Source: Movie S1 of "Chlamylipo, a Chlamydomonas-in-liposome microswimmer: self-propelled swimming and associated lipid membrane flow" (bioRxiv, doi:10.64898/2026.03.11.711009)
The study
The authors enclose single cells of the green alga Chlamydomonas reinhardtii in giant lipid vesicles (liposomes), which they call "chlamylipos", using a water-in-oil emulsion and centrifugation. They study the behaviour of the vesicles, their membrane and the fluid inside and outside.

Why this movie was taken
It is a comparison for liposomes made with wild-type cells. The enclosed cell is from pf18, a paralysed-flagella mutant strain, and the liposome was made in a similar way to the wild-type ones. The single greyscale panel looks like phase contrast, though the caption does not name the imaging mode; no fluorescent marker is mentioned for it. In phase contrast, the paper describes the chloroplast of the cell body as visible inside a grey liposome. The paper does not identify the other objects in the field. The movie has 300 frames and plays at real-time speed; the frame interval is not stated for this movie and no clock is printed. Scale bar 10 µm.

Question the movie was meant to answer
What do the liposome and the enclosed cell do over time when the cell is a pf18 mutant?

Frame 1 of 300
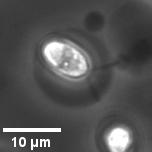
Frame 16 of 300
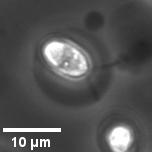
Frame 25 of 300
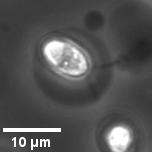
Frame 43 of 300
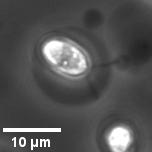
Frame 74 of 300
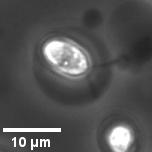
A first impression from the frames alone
An unbeating flagellum appears to cross the liposome boundary for the whole movie. Frames: a thin, nearly straight strand runs from close to the anterior end, across the round vesicle outline, to a dark spot about 5-6 µm away. It is clearest around frames 84, 206-237 and 257-300. It moves broadly with the cell body, and no stroke or travelling bend is visible. Established knowledge: pf18 flagella assemble but lack the central pair and are paralysed, and stiff microtubule bundles can hold tubes in lipid membranes. Inference: a passive axoneme may hold a membrane tube open, or may have been trapped across the membrane when the vesicle formed during centrifugation. If so, an outward membrane projection would not by itself prove active beating. Alternatives are projection (the flagellum passing above or below the vesicle rim), a pierced or leaky membrane, or a cell that is not fully enclosed. No membrane around the strand can be seen.

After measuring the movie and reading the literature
Paralysed flagellum may stick out of lipid bubble
In the one filmed liposome holding an alga with paralysed flagella, one of its two straight strands continues about 1.2 µm past the bubble's outline throughout the movie and moves with the rocking cell, which fits a flagellum held out passively, but the membrane around it cannot be seen.

No test available here can show the membrane, so the central claim, a lipid sleeve around a passive flagellum, is untested. What follows concerns one cell in one movie, and one of its two strands.

A pf18 cell has flagella that do not beat, and the source uses it to show that liposomes move only when flagella do. The first reader noticed a straight strand running from the cell across the liposome edge. It is present throughout. A second strand runs to the lower-right rim and stops there. Lines through the two meet about 0.6 µm from the cell's anterior tip, as two flagella should.

The strand moves with the cell. The body rocks by about 1.4° SD, and its rotation plus translation predict the strand's vertical motion inside the vesicle (r 0.96) and just beyond the rim (r 0.92); with slow drift removed these are 0.87 and 0.82, against shifted controls of at most 0.27.

A further test cuts the other way. Followed column by column, the ratio of observed to predicted motion falls from about 1.2 at the rim to 0.88 at 1.2 µm outside, or from 0.90 to 0.51 for fast motion, and then collapses. The outer part is therefore not a simple rigid rod. Its far end may be bent, stuck, or replaced by a lipid tether. The dark spot beyond it does not follow the cell, and the strand is not shown to reach it.

I keep the sleeve as the single likeliest reading, at 42%. The apex lies only 4.3 µm from the rim along the strand, too short for a usual straight flagellum, and passive axonemes are stiff (established knowledge, inference). Beating flagella in the same system push out membrane-covered spikes (Fig. 3; Movie S5). Rivals are incomplete enclosure (22%), a collinear tether (16%) and a pierced membrane (12%). Cell and vesicle move together, which fits enclosure or sticking alike. The rim bulge at the second strand, 15 of 15 windows, does not follow that strand and is only suggestive. Absence of beating rests on eye inspection, since the spectral test failed its control.

The source reports no swimming or rotation and says the cell does not induce membrane deformation. The passages read do not mention the strand. Microtubules growing in liposomes already make spikes without beating (PMC7943604), whereas E. coli tubes were not seen with dead cells (PMC9407364). What would be new is a ready-made, non-beating flagellum doing so. The propulsion result stands. A membrane dye would decide.

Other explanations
1. Cell not fully enclosed, or above/below the liposome with flagella outside: about 22%. For: dark edge up to about 5 px outside the fitted circle where the cell abuts the rim. Cell and vesicle move together (x r 0.87, high-pass 0.65; y high-pass 0.75, null 0.30), but that fits enclosure or adhesion alike. Against: the bright body lies inside the circle; S2 stops at the rim. Simple overlap by an enclosed flagellum is ruled out: anything inside a sphere projects inside its outline (inference).
2. Flagellum ends near the rim and a collinear lipid tether runs to a slower object: about 16%, raised from 8% by a check. A tether pinned at about 124 px should show roughly 0.68 and 0.49 at 116 and 118 px, starting from 1.24 at the rim (my calculation). Raw slopes (0.97, 0.88) lie between tether and rigid lever; high-pass slopes (0.68, 0.51) are nearer a tether. A flagellum whose tip is stuck or bent gives the same pattern.
3. Flagellum pierces, or was trapped across, the bilayer: about 12%. For: no broad tent. Against: vesicle contrast persists; a tight seal is not excluded.
4. Strand of another cell or debris: about 5%. Against: apex convergence and co-rotation.
5. Drift, duplicate frames, display: about 1%.
Other: about 2%.

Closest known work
NEAREST: PMC7943604 (opened, passages): microtubules growing in deflated liposomes make spiking protrusions; tense vesicles stay spherical. Same: stiff microtubule bundles deform a vesicle without beating. Differs: polymerisation supplies the force. Left as new, if true: a preformed, non-beating axoneme on a living cell does it.
PMC13333194 (opened, passages): journal version of the source; same pf18 control, protrusions attributed to beating.
PMC9407364 (opened, passages): motile E. coli extrude tubes; none containing bacteria with dead cells, which speaks against passive tubes in general, though dead E. coli lack the forced fit of a long flagellum.
PMC7680900 (opened, passages): fascin-actin bundles make filopodia-like protrusions in vesicles; no cell.
PMC4384090 (search abstract only): beads forced apart by tweezers raise tubular projections; external force.

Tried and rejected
Translation-only comparison: rejected, it ignored cell rotation and one box mixed strand with spot. Rigid registration replaced it; its synthetic test recovered 65-95% of imposed 0.5-2° rotations, so rotation is underestimated and absolute slopes (including those above 1) are approximate; their fall with distance is the safer reading. A fully rigid lever out to the spot: rejected. My earlier 1.4 µm extent by image shape is narrowed to about 1.2 µm by motion. S2 slope 0.49, perhaps an aperture effect, does not support exact rigidity. S2 bulge following S2: not found (r -0.21). Beat spectrum: failed its positive control. Cell-vesicle co-motion: real but does not decide enclosure.

